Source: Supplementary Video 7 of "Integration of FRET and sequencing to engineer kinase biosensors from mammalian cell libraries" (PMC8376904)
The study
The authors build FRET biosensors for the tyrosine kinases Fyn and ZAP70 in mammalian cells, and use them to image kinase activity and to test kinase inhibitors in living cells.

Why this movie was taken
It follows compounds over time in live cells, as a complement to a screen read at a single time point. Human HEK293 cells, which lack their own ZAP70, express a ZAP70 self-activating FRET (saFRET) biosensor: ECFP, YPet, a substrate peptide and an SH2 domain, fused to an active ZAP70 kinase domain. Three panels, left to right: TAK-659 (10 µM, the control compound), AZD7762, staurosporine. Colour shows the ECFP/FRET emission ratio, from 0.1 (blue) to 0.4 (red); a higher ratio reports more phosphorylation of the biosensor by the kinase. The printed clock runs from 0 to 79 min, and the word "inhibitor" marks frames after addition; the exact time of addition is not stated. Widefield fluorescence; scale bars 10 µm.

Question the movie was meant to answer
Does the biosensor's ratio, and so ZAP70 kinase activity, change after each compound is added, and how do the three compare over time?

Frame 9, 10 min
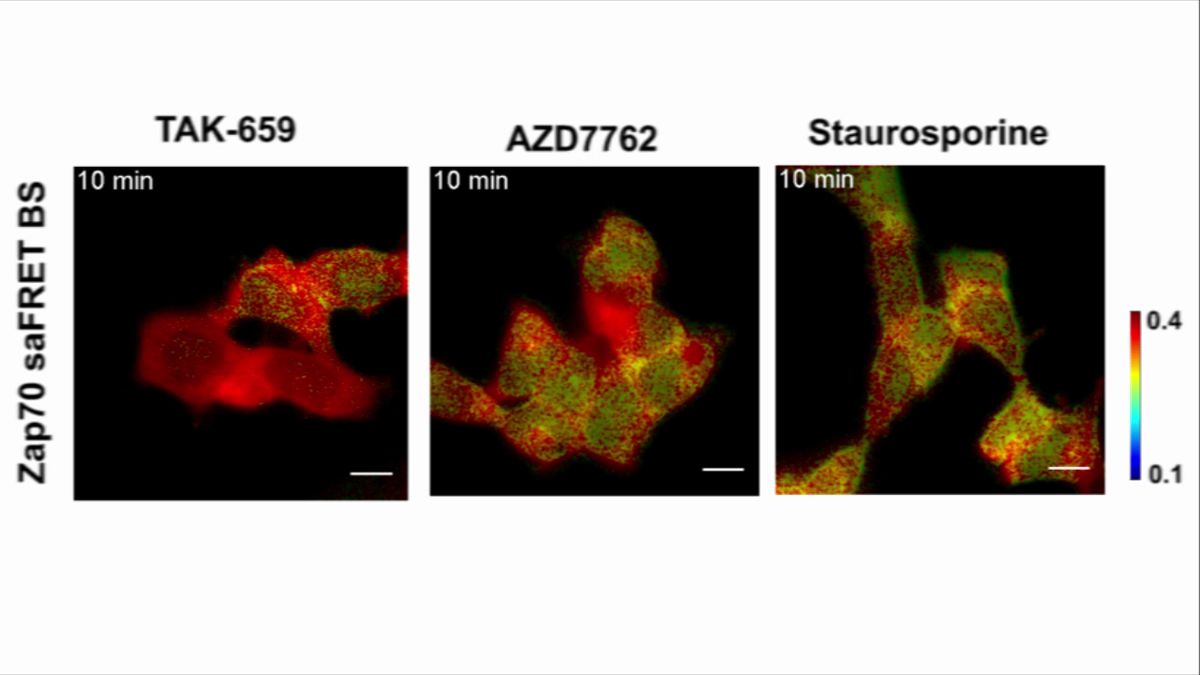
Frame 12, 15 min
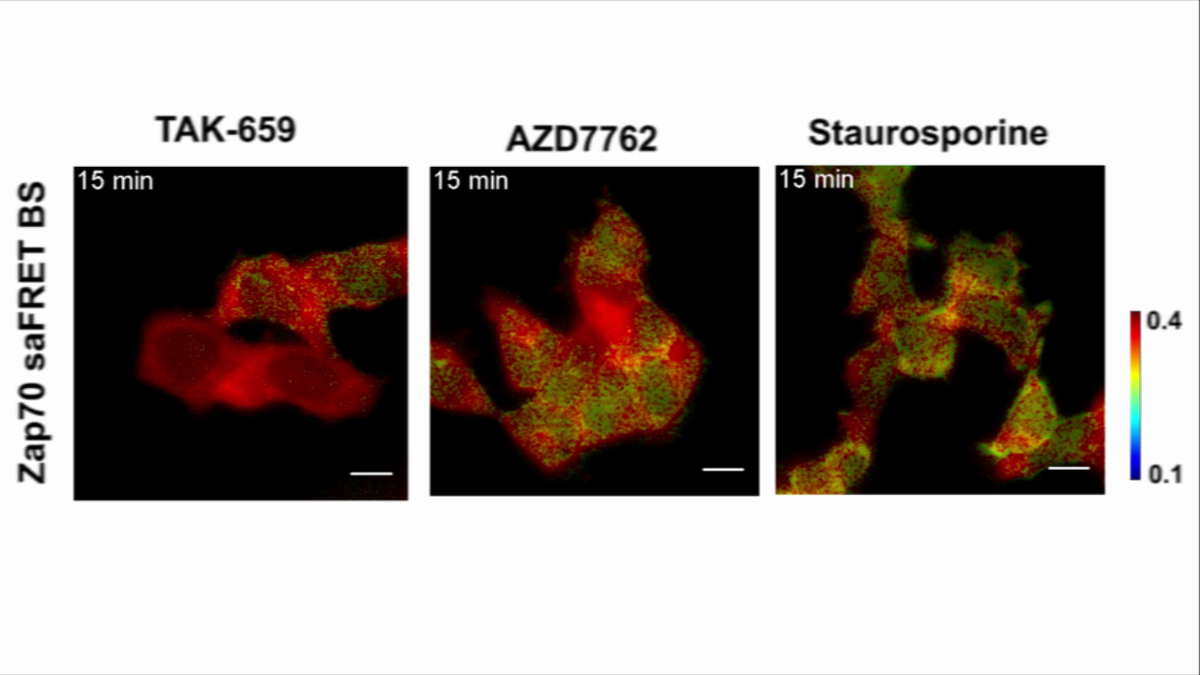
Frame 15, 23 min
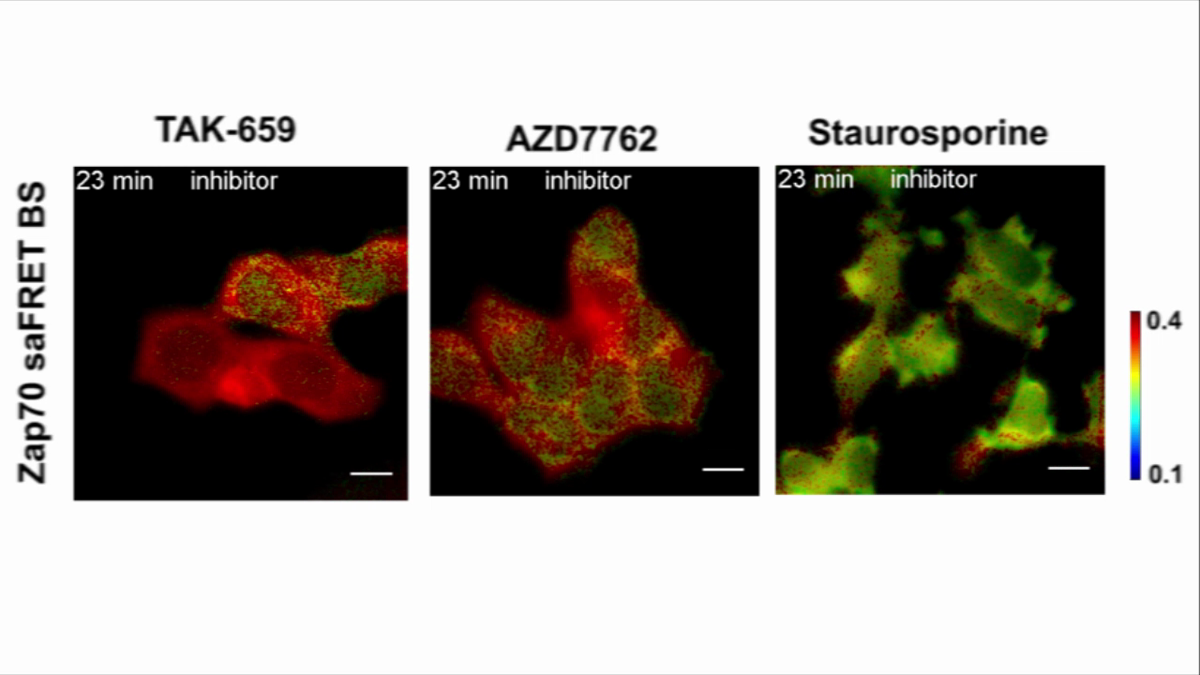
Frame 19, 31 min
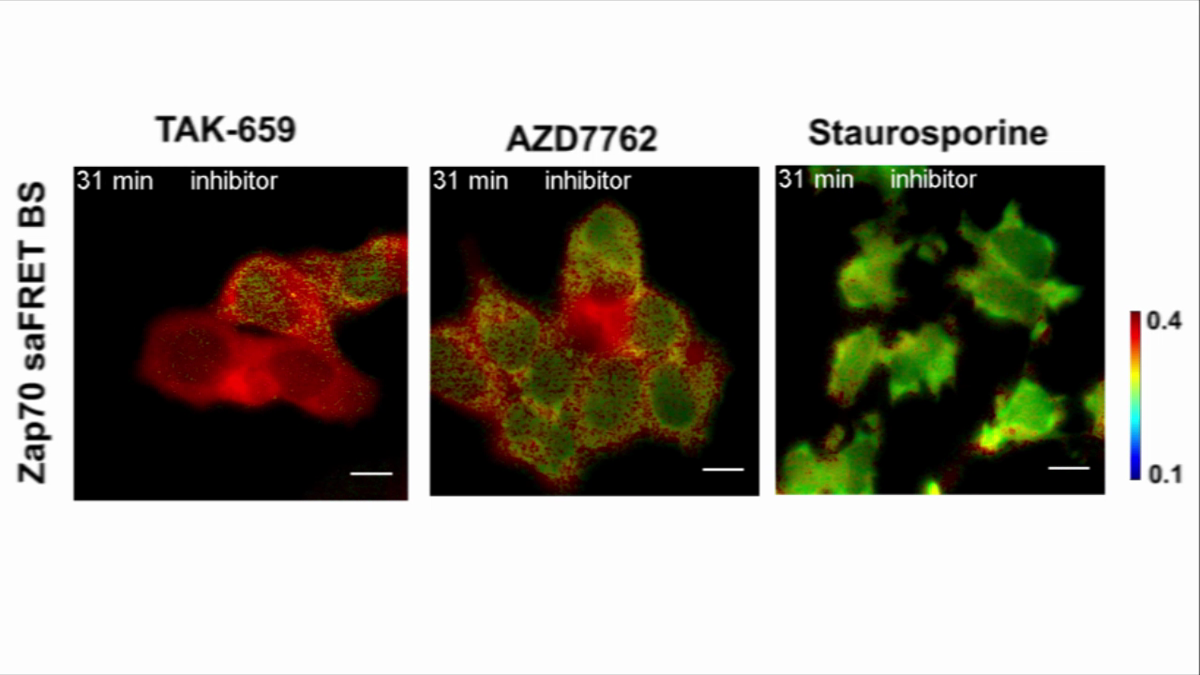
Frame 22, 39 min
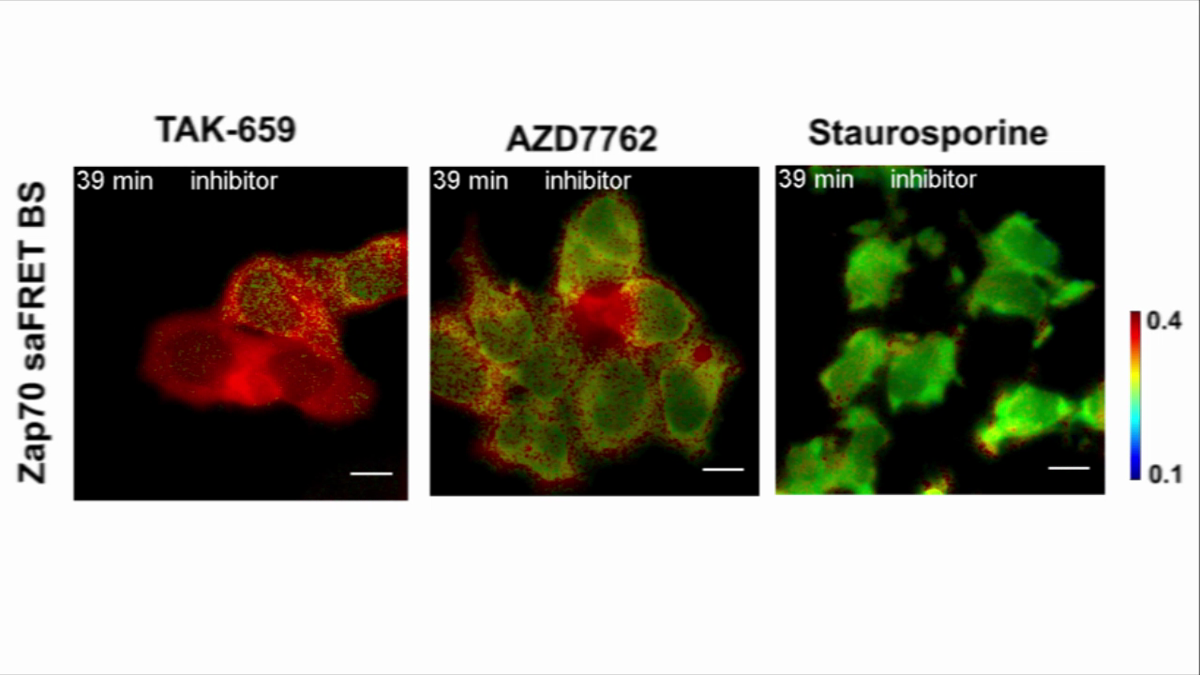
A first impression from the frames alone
Cell shape breaks down before the biosensor loses phosphate. Seen: between 10 and 15 min the long smooth borders become ragged and the elongated cells pinch into segments, while the mean ratio stays at about 0.32. The ratio first drops at 23 min (about 0.28), when the label is first shown in the sampled frames. Known: staurosporine can shrink HeLa cells within 2-5 min (PMC3430301). Inference: if the drug was already present at 15 min, another staurosporine-sensitive kinase controlling actomyosin responded before the ZAP70 readout, which must wait for SH2 release and dephosphorylation. The delay would then measure phosphatase and SH2 turnover rather than drug entry. The competing explanation is disturbance of the medium or spontaneous remodelling before the drug.

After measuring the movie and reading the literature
Cells turn ragged before the labelled drug addition
In one staurosporine field the cells become ragged one image before their kinase sensor starts to fall, but the paper marks the drug as added just after that image, so early drug, disturbance or chance can explain the order as well as a slow sensor can.

The tests that would decide this cannot be run: there is no recorded addition time, no vehicle movie and no staurosporine course with the kinase-dead sensor. The one available check, the paper's own marking of drug addition, goes against the reader. The 15 min image has no inhibitor label, Fig. 6f shows it as pre-drug, and the arrow in Fig. 6g points to about 16 min by my reading.

What is seen: only 12 of 41 frames are distinct images, so the order rests on one image of one field. Between 10 and 15 min the staurosporine cells change shape. Outline overlap drops to 0.69, the lowest of nine pre-label intervals across three panels at five of five thresholds; four of five regions take part and one barely changes. Edge roughness agrees clearly at only two of five thresholds. The ratio was not flat near 0.32: it rose from 0.335 to 0.358, then fell to 0.311 at 23 min, in all five regions and in cell interiors.

What it may mean: staurosporine shrinks HeLa cells within 2-5 min, and this change runs on into the drug phase. I put about 45% on drug reaching the well just before its '15 min' image. This is inference. Disturbance (about 25%) has real support: AZD7762 also has its lowest pre-label overlap in that same step at five of five thresholds, and in Video 3 cells carrying the kinase-dead sensor scallop soon after TAK-659. Spontaneous change remains (about 20%).

The mechanism is untested. Some related sensors respond within about 3 min (Fyn with PP1, 0.394 to 0.321); the active ZAP70 sensor in Video 3 falls more slowly (0.313 to 0.293 from 6 to 12 min). So a lag of minutes is possible, but 5-8 min sampling cannot measure it or assign it to phosphatase or SH2 turnover. Staurosporine also raises the kinase-dead ratio by about 22% at the endpoint, which could hide an early fall.

The paper prints the ragged image and the ratio curve, and a referee raised the shape change, but the order is not discussed in what I read. A fast physical response before slower signalling under staurosporine is known. What is left is a caution: the image used as pre-drug baseline in Fig. 6f may not be undisturbed.

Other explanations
1. Handling or medium disturbance, about 25%. For: 2 of 3 panels (staurosporine, AZD7762) have their lowest pre-label overlap in the same 10-15 min step at 5 of 5 thresholds; in Video 3, kinase-dead-sensor cells scallop within 1.5-3 min of the TAK-659 label, so neither staurosporine nor sensor activity is needed. Against: TAK-659 panel is still at 4 of 5 thresholds (0.92-0.94; but 0.79, its lowest, at threshold 80); the Video 3 change may itself be a drug effect. Early drug in both wells would fit the AZD7762 change too.
2. Spontaneous remodelling before drug, about 20%. For: the paper's stated order; one region of 5 is unchanged; ratios drift before drug (Fig. 6g). Against: 4 of 5 regions change together, in the direction later seen under drug.
3. True lag of the sensor from SH2 release and dephosphorylation, about 10%. Against: Video 1 Fyn sensor falls 0.394, 0.355, 0.321 at 7.5, 9, 10.5 min with PP1 labelled by 7.5 min; one Video 4 sensor falls 0.347 to 0.327 in one 1.5 min step. For: other ZAP70 sensors fall more slowly, e.g. Video 3 active sensor 0.313, 0.307, 0.302, 0.298, 0.293 from 6 to 12 min, TAK-659 labelled at 6 min, so a lag of minutes is not excluded. Sampling at 5-8 min cannot measure it.
4. Optical masking, could add to any: staurosporine raises the kinase-dead sensor's endpoint ratio by about 22% (Fig. 6e; Supp. Fig. 11b about 0.19 to 0.23). TAK-659 also raises it transiently in Video 3 (0.210 to 0.228). Time course under staurosporine not shown.
5. Defocus or duplicated frames alone: rejected.

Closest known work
PMC3430301 (passages opened) is nearest: staurosporine shrinks HeLa cells at 2-5 min, while p38 and JNK phosphorylation rise only from 20-30 min. Same: fast physical response before a slower signalling readout. Differs: cell volume and MAP kinase blots, not outline and a tyrosine-kinase sensor.
PMC4151592 (passages opened): staurosporine shrinks astrocytes into processes with actin rearrangement, Rho inhibition suggested; hours, 0.5 uM.
PMC3901126 (search listing only): early shrinkage after staurosporine independent of initiator caspases.
PMC8376904 (source, opened): both shape change and ratio fall, not their order.
Left as new: at most the order outline-then-ZAP70-sensor in one HEK293 field, and only if drug was present at 15 min. Not met in my eight searches, which were title and abstract only.

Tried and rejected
Frame-by-frame timing (frames are repeats). Edge saturation hiding a fall in cell bodies (depth and region ratios). Defocus. Field jump at 15 min: staurosporine shift -0.4 px; AZD7762 5.6 px, similar to 4-5 px seen earlier in the staurosporine panel; a disturbance of the AZD7762 well is not excluded. Roughness as a robust measure: failed at low thresholds. First registration script failed, rerun. Searches gave no direct precedent.

